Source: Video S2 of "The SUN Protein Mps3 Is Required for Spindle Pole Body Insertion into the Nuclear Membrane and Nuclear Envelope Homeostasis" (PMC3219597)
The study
Mps3 is a membrane protein of the nuclear envelope and of the spindle pole body, the yeast equivalent of the centrosome. Yeast nuclei divide without breaking down their envelope. The authors mutate different regions of Mps3 and examine growth, spindle pole bodies and the nuclear envelope.

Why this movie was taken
It follows living Saccharomyces cerevisiae cells carrying MPS3-G186K, a point mutant in a putative P-loop motif, under a galactose-inducible promoter (GAL-MPS3-G186K). Cells are in medium with 2% raffinose and 2% galactose, so the mutant protein is being made, with no other chemical added; a companion movie shows GAL-MPS3 cells. HDEL-dsRed (red) marks the nuclear membrane and ER; Pus1-GFP (green) marks the nucleus. Single merged panel; each frame is a maximum projection of a confocal stack (17 slices, 0.7 µm steps). The caption gives 23°C. The printed clock runs from 60 to about 209 min, apparently time since galactose addition, roughly 1.4 min per frame. Scale bar 5 µm.

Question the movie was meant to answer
How do the nucleus and the nuclear/ER membrane look and behave over time while the mutant protein is expressed?

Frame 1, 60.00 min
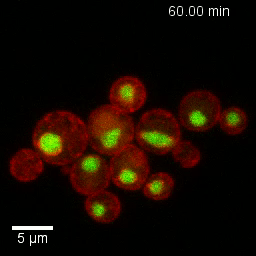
Budding yeast keep the nuclear envelope intact throughout mitosis. Spindle pole bodies sit in the envelope and build the spindle inside the nucleus, so the membrane must stretch through the bud neck and be remodelled as the nucleus divides. Mps3, a SUN protein of the inner nuclear membrane and the spindle pole body half-bridge, helps pole bodies duplicate. The movie asks what accumulating the G186K mutant does to that envelope. Pus1-GFP, a nuclear tRNA-modifying enzyme, fills the nucleoplasm, and HDEL-dsRed fills the lumen shared by envelope and ER.

After about an hour of probable induction, the envelopes still look largely normal. Most nuclei are compact and round, with Pus1 concentrated inside and a thin, partly visible HDEL rim, while cortical ER lines each cell. The cells are at mixed cycle stages: several mother–bud pairs appear to have a nucleus in each half, whereas the large cell's bud has none yet. One nucleus is stretched across its mother toward an adjoining bud that lacks Pus1, with HDEL richer at its tips. This fits a spindle elongating near anaphase onset, but early envelope distortion is possible. Projection flattens the stack, so fine membrane folds or layers could be hidden.

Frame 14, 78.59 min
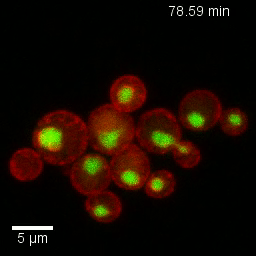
The stretched nucleus enters its bud in bouts rather than in one steady push. By 66–69 min an HDEL-rich tip reaches the neck, at 70 min it pulls back into the mother, and from about 73 min it returns with Pus1 inside it. By 79 min about a tenth of the pair's Pus1 signal lies in a small bud lobe, joined through the neck to a much larger body in the mother, which lengthens and shortens between frames. Envelope and nucleoplasm therefore move together, and Pus1 stays concentrated in the nuclei, with no sign of gross rupture.

In wild-type yeast, fast anaphase usually draws out two comparable nuclear lobes within several minutes. Almost 19 minutes here with so little nucleus across the neck, and one visible retreat, weakens my earlier suggestion of anaphase onset. Opposing cytoplasmic microtubule and dynein forces may be tugging a preanaphase nucleus, or spindle or envelope mechanics may be impaired by the mutant Mps3. Without a spindle marker, these cannot be separated.

Elsewhere the nuclei change little. The large cell's bud still lacks a nucleus, and one neighbour's nucleus stays irregular, probably pressed against a vacuole.

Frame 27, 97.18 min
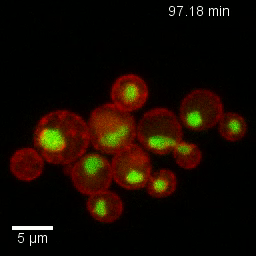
The nucleus at the bud neck keeps being pulled back and forth rather than steadily divided. Its bud lobe shrinks back to the neck as the mother body lengthens at about 82 min, re-enters by 86, retreats again near 91 min, and from 94 min returns larger, with close to a fifth of the pair's Pus1. This repeated reversal favours opposing cytoplasmic microtubule and dynein forces on a preanaphase nucleus: in budding yeast held before anaphase by loss of Cdc20, the envelope spans the neck while the spindle and chromatin shuttle across it every several minutes (PMC5365125). The lobes remain connected and Pus1 is retained, so transport forces deform the envelope without obvious rupture. Whether the mutant Mps3 prolongs this state is untested here.

The irregular nucleus in the central cell has changed more persistently: its thin extension has broadened into a rod with two unequal lobes, both filled with Pus1. With no bud visible at its tip, this could be envelope expansion along the presumed vacuole or a spindle elongating within the mother. Most other nuclei remain compact, so any effect of the mutant is still uneven.

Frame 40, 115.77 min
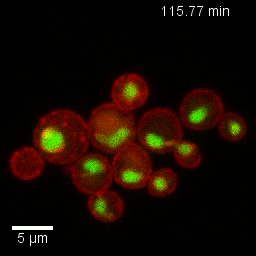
The nucleus at the bud neck has stopped oscillating and is resolving into two bodies, so the entry that seemed reversible at 97 min has now held. The mother body withdraws from the neck and becomes compact, while the bud lobe rounds up. By about 113 min only a thin bridge joins them, rich in HDEL and poor in Pus1. Nucleoplasm has apparently drained into the lobes, leaving mostly envelope, as in the narrow bridge of late yeast mitosis. Anaphase is therefore now plausible, though the bud share is small and still near the neck. Chromosome segregation and membrane fission cannot be judged without DNA or spindle markers.

The central cell's nucleus bends into an arc with a fainter, thinning tail, following the edge of the presumed vacuole. This favours envelope spreading over spindle elongation. Several other nuclei become oval or flattened, and the lowest cell's extends a faint Pus1-containing tail. Mild envelope expansion is possible, but rotation or vacuole pressure could produce these shapes. The large cell's bud still lacks a nucleus.

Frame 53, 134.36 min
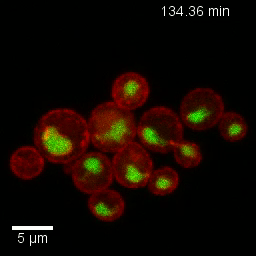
The envelope distortion is spreading to more nuclei, with more membrane surface apparently wrapping the nucleoplasm than a sphere needs. In the large cell, the nucleus had stayed nearly round. From about 120 min it lengthens, then bends into a kidney shape with an HDEL-rich cap at one end, possibly excess or stacked membrane. The lower central cell's nucleus draws out a tapering point with an HDEL-rich tip toward the adjoining small cell, and a neighbour shows a faint extension poor in Pus1. The central cell's arc thickens into a wedge but keeps its tail. Several of these shapes last many minutes, so membrane expansion by the mutant is now likelier, though vacuole pressure or microtubule pulling could still contribute.

The dividing nucleus has begun to stretch again without being cut. Its two bodies hold about 4 µm apart until 123 min, then drift to almost 5 µm by 134 min. The mother body backs away from the neck on a drawn-out tail, and the HDEL-rich bridge lasts throughout. Slow spindle elongation is plausible, but no spindle is visible. Pus1 remains concentrated in the nuclei; both markers dim together in a single step at 124 min, which is an imaging change and not leakage. The large cell's bud still has no nucleus.

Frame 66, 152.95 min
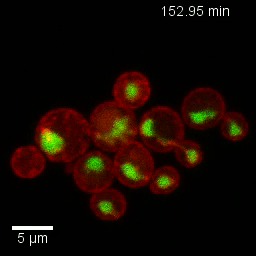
The nucleus spanning the bud neck keeps pulling its two bodies apart, yet the envelope between them is not visibly cut. The mother body goes on retreating to the far side of its cell, and from about 142 min the bud lobe also moves deeper into the bud. Their centres separate from about 4.8 to 6.4 µm in this interval, roughly 0.08 µm per minute, and the HDEL-rich, Pus1-poor bridge lengthens to span the gap. A steady one-way separation fits late spindle elongation better than another oscillation, but it is slow. The added bridge membrane could come from the connected ER or from excess envelope.

Elsewhere, distortion is partly reversible. The large cell's kidney-shaped nucleus becomes more compact within minutes and settles against the cortex, but its HDEL-rich cap stays, so local membrane accumulation is the sturdier sign. The neighbour's faint extension disappears, whereas the central cell's irregular nucleus and the lower central cell's tapered tip endure. The upper-right nucleus flattens and lengthens, perhaps against a vacuole. Pus1 remains mainly nuclear, and the large cell's bud still lacks a nucleus.

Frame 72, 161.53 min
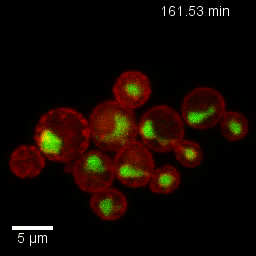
The dividing nucleus has probably separated at last: its bridge loses continuity on the bud side at about 159–160 min, some 45 min after it first thinned. The two bodies reach their widest spacing, about 6.5 µm, near 156 min. The bridge then fades inside the bud and the bodies spring back to about 5.8 µm, mainly because the bud nucleus returns toward the neck. It becomes compact and rounded with an HDEL-rich edge facing the neck, while the mother keeps a tail of HDEL and faint Pus1 reaching toward it. Recoil as the bridge fades fits loss of a pushing spindle followed by envelope fission near the neck, though a thread too thin to detect could remain. Pus1 stays nuclear, so any cut apparently resealed.

The leftover tail suggests another origin for extensions elsewhere. The lower central and upper-right nuclei lengthen into narrow arms pointing toward small neighbours that already have nuclei, so a new division into those cells is unlikely. The arms may be unretracted division remnants, or excess envelope flaring around vacuoles, as in the central cell's persistent crescent. The large cell keeps its HDEL-rich cap, and its bud still lacks a nucleus.

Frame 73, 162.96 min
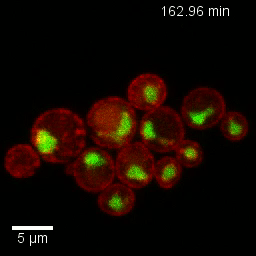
The cells shift abruptly against one another in this interval, so most apparent changes in nuclear shape probably reflect cells turning rather than envelope remodelling within 1.4 minutes. The large cell and its nucleus-free bud move together, suggesting they are still attached, while the uppermost cell rolls around the central cell. Loose packing or release of cell contacts could cause this; the movie shows no cause.

The changed views are informative. The lower central nucleus, previously drawn out into an arm, now looks like a short wedge, so its length depends partly on viewing angle and I should not count its lengthening as firm evidence of membrane growth. The central nucleus still cups a round, hazy compartment, now more clearly outlined, which strengthens the vacuole-wrapping interpretation.

In the recently divided pair, which hardly moved, the mother keeps its HDEL-containing tail with faint Pus1, so the remnant has not been promptly reabsorbed. Pus1 remains nuclear, without evident rupture.

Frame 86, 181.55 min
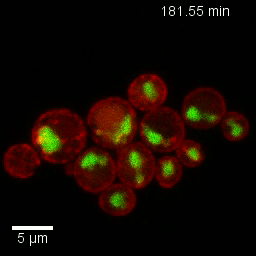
Several nuclei are becoming lobed while staying whole, which strengthens the case for surplus envelope. The lower central cell hardly turns now, yet its wedge-shaped nucleus lengthens over about 10 minutes. The main body moves away from the small neighbour, and a waist then narrows between it and a dimmer, HDEL-rich lobe left at the cortex. My worry that viewing angle explained its extension therefore looks too cautious. The upper-right nucleus also narrows into unequal lobes, and the cell below the central one gains a dim side lobe.

No new bud receives these lobes, so a normal division is unlikely, though a spindle elongating inside the mother remains possible. In budding yeast delayed in mitosis, excess envelope flares beside the nucleolus (PMC10298490), which might explain the weaker Pus1 signal, but a thin lobe would also look dim.

In the divided pair, the mother nucleus slides about 1 µm toward the neck, so its tail spans a shorter gap. HDEL-rich membrane also gathers between the bud nucleus and the neck, and at about 170 min and again near 176–181 min it nearly meets the mother's patch. Either a connection survives or cortical ER bridges the view, so the separation at 160 min is less certain than it looked. The central crescent and the large cell's HDEL-rich cap persist, and Pus1 remains nuclear.

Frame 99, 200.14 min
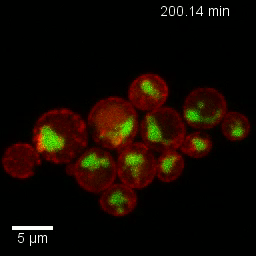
The nuclei keep changing shape without dividing, as expected if loose surplus envelope is being pushed around. The lower central nucleus thins to a stem by 184 min, refills its lobe by 187, bends into a crescent near 197, then broadens with a dim tail. A spindle elongating inside the mother should instead drive its lobes steadily apart, so that alternative weakens. The large cell's nucleus bends into a kidney shape again at about 190–196 min and then rounds up. The upper-right nucleus extends a faint arc along the cortex, and from about 191 min a small Pus1-containing spot or thin projection appears above it, vanishes and reappears, as a slender, moving outgrowth would. The lowest nucleus gains a small lobe late.

In the divided pair, the mother nucleus stays near the neck but stretches along the dark, presumed vacuole, still trailing a thin tail. In its bud, HDEL-rich membrane now forms a lasting patch on the neck side of the nucleus. Similar HDEL-rich membrane persists beside the central and large cells' nuclei, so local accumulation occurs in at least three cells. Pus1 stays nuclear, so distortion proceeds without obvious rupture. Without a wild-type comparison here, the mutant's causal role remains inferred.

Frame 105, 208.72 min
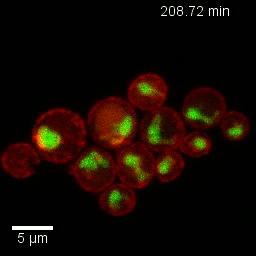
The nuclei keep redistributing nucleoplasm through a deformable, still connected envelope, and no division is completed by the end of the recording. The lower central nucleus goes from a broad body with a dim tail to two unequal lobes joined by a waist, forming over about 5 minutes from 203 min. This dumbbell keeps intramother spindle elongation possible, although the nucleus's earlier reversals still favour surplus envelope.

Other extensions are short-lived. The upper-right nucleus loses its spot-tipped projection by about 207 min but keeps its cortical arc. The lowest nucleus bends, then becomes more compact as its small lobe disappears. In the central cell, the faint Pus1 sheet under the presumed vacuole shrinks, while the HDEL-rich, Pus1-poor patch persists, as do the large cell's cap and the patch on the neck side of the bud nucleus in the divided pair. A small HDEL-rich, Pus1-poor spot also appears within the lobed nucleus of the cell below the central one, perhaps a fold of envelope. These patches probably mark accumulated membrane, though folds cannot be resolved. Pus1 remains nuclear, and the large cell's bud ends without a nucleus.

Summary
Yeast divide the nucleus inside a closed envelope, so the spindle and cytoplasmic microtubules must push and pull a membrane that stretches through the bud neck and is later cut. At 60 min most nuclei were compact, Pus1-filled bodies. One nucleus entered its bud in bouts from about 73 min, moved back and forth until about 94 min, then became two bodies joined by an HDEL-rich, Pus1-poor bridge by 111–113 min. From about 124 min the bodies drifted from 4 to 6.5 µm apart. Near 160 min the bridge lost visible continuity and the bodies recoiled, leaving a tail in the mother and a growing HDEL-rich patch on the neck side of the bud nucleus; these nearly met again at 170–181 min, so complete separation is not proven. Meanwhile the central cell's nucleus spread around a presumed vacuole. From about 120 min other nuclei bent, tapered or formed lobes, and by 172–209 min several were dumbbells or had side arms that grew and shrank without completing division. HDEL-rich patches persisted beside the large and central cells' nuclei. Pus1 stayed mainly nuclear, so the envelopes deformed without obvious rupture.

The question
While the mutant is probably accumulating, nuclei go from mostly round to elongated, crescent-shaped or lobed, and HDEL-rich membrane gathers beside some of them. Comparing 60 with 152.95, 181.55 and 208.72 min shows this best; the 115.77 and 152.95 min frames show the persistent division bridge. In the companion GAL-MPS3 movie, one nucleus enters its bud at about 77 min, separates about four times faster, loses its bridge by about 100–103 min and rounds up. Some GAL-MPS3 nuclei also become lobed late, but clearly indented outlines are about half as common after 185 min (11% against 24%, in a few cells each). The movie answers how nuclei look and behave fairly clearly, but why only partly. Surplus envelope is my preferred reading, and a review reports that this mutant, but not wild-type Mps3, adds up to eight extra membrane bilayers and halts mitosis (PMC7058695). Vacuole pressure, microtubule pulling or spindles elongating inside mothers could contribute. Projection hides membrane layers, and one nucleus was already stretched at 60 min.

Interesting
1. The large cell's presumed bud never receives a nucleus or grows in 149 min, and a tiny bud-like bump on the neighbour below it barely grows. No clear new bud appears, whereas buds grow in the companion movie at the same temperature. This may mean cell-cycle arrest, for example from failed pole body duplication, or light damage. I am confident of the observation, not the cause. Image a spindle pole body marker and tubulin, with GAL-MPS3 and empty-vector cells under the same illumination.

2. Side lobes are often poor in Pus1 and HDEL-rich at the tip, and some point toward small neighbours. They could be nucleolar flares or unretracted division remnants. Confidence is moderate that the lobes are real, low on identity. Label the nucleolus and DNA, and follow lobes from the previous division.

3. The central cell's presumed vacuole contains diffuse HDEL-channel signal from 60 min onward. ER turnover, leaked reporter or autofluorescence could explain it; confidence is low. Add a vacuole membrane dye, image cells without reporters, and test autophagy mutants.

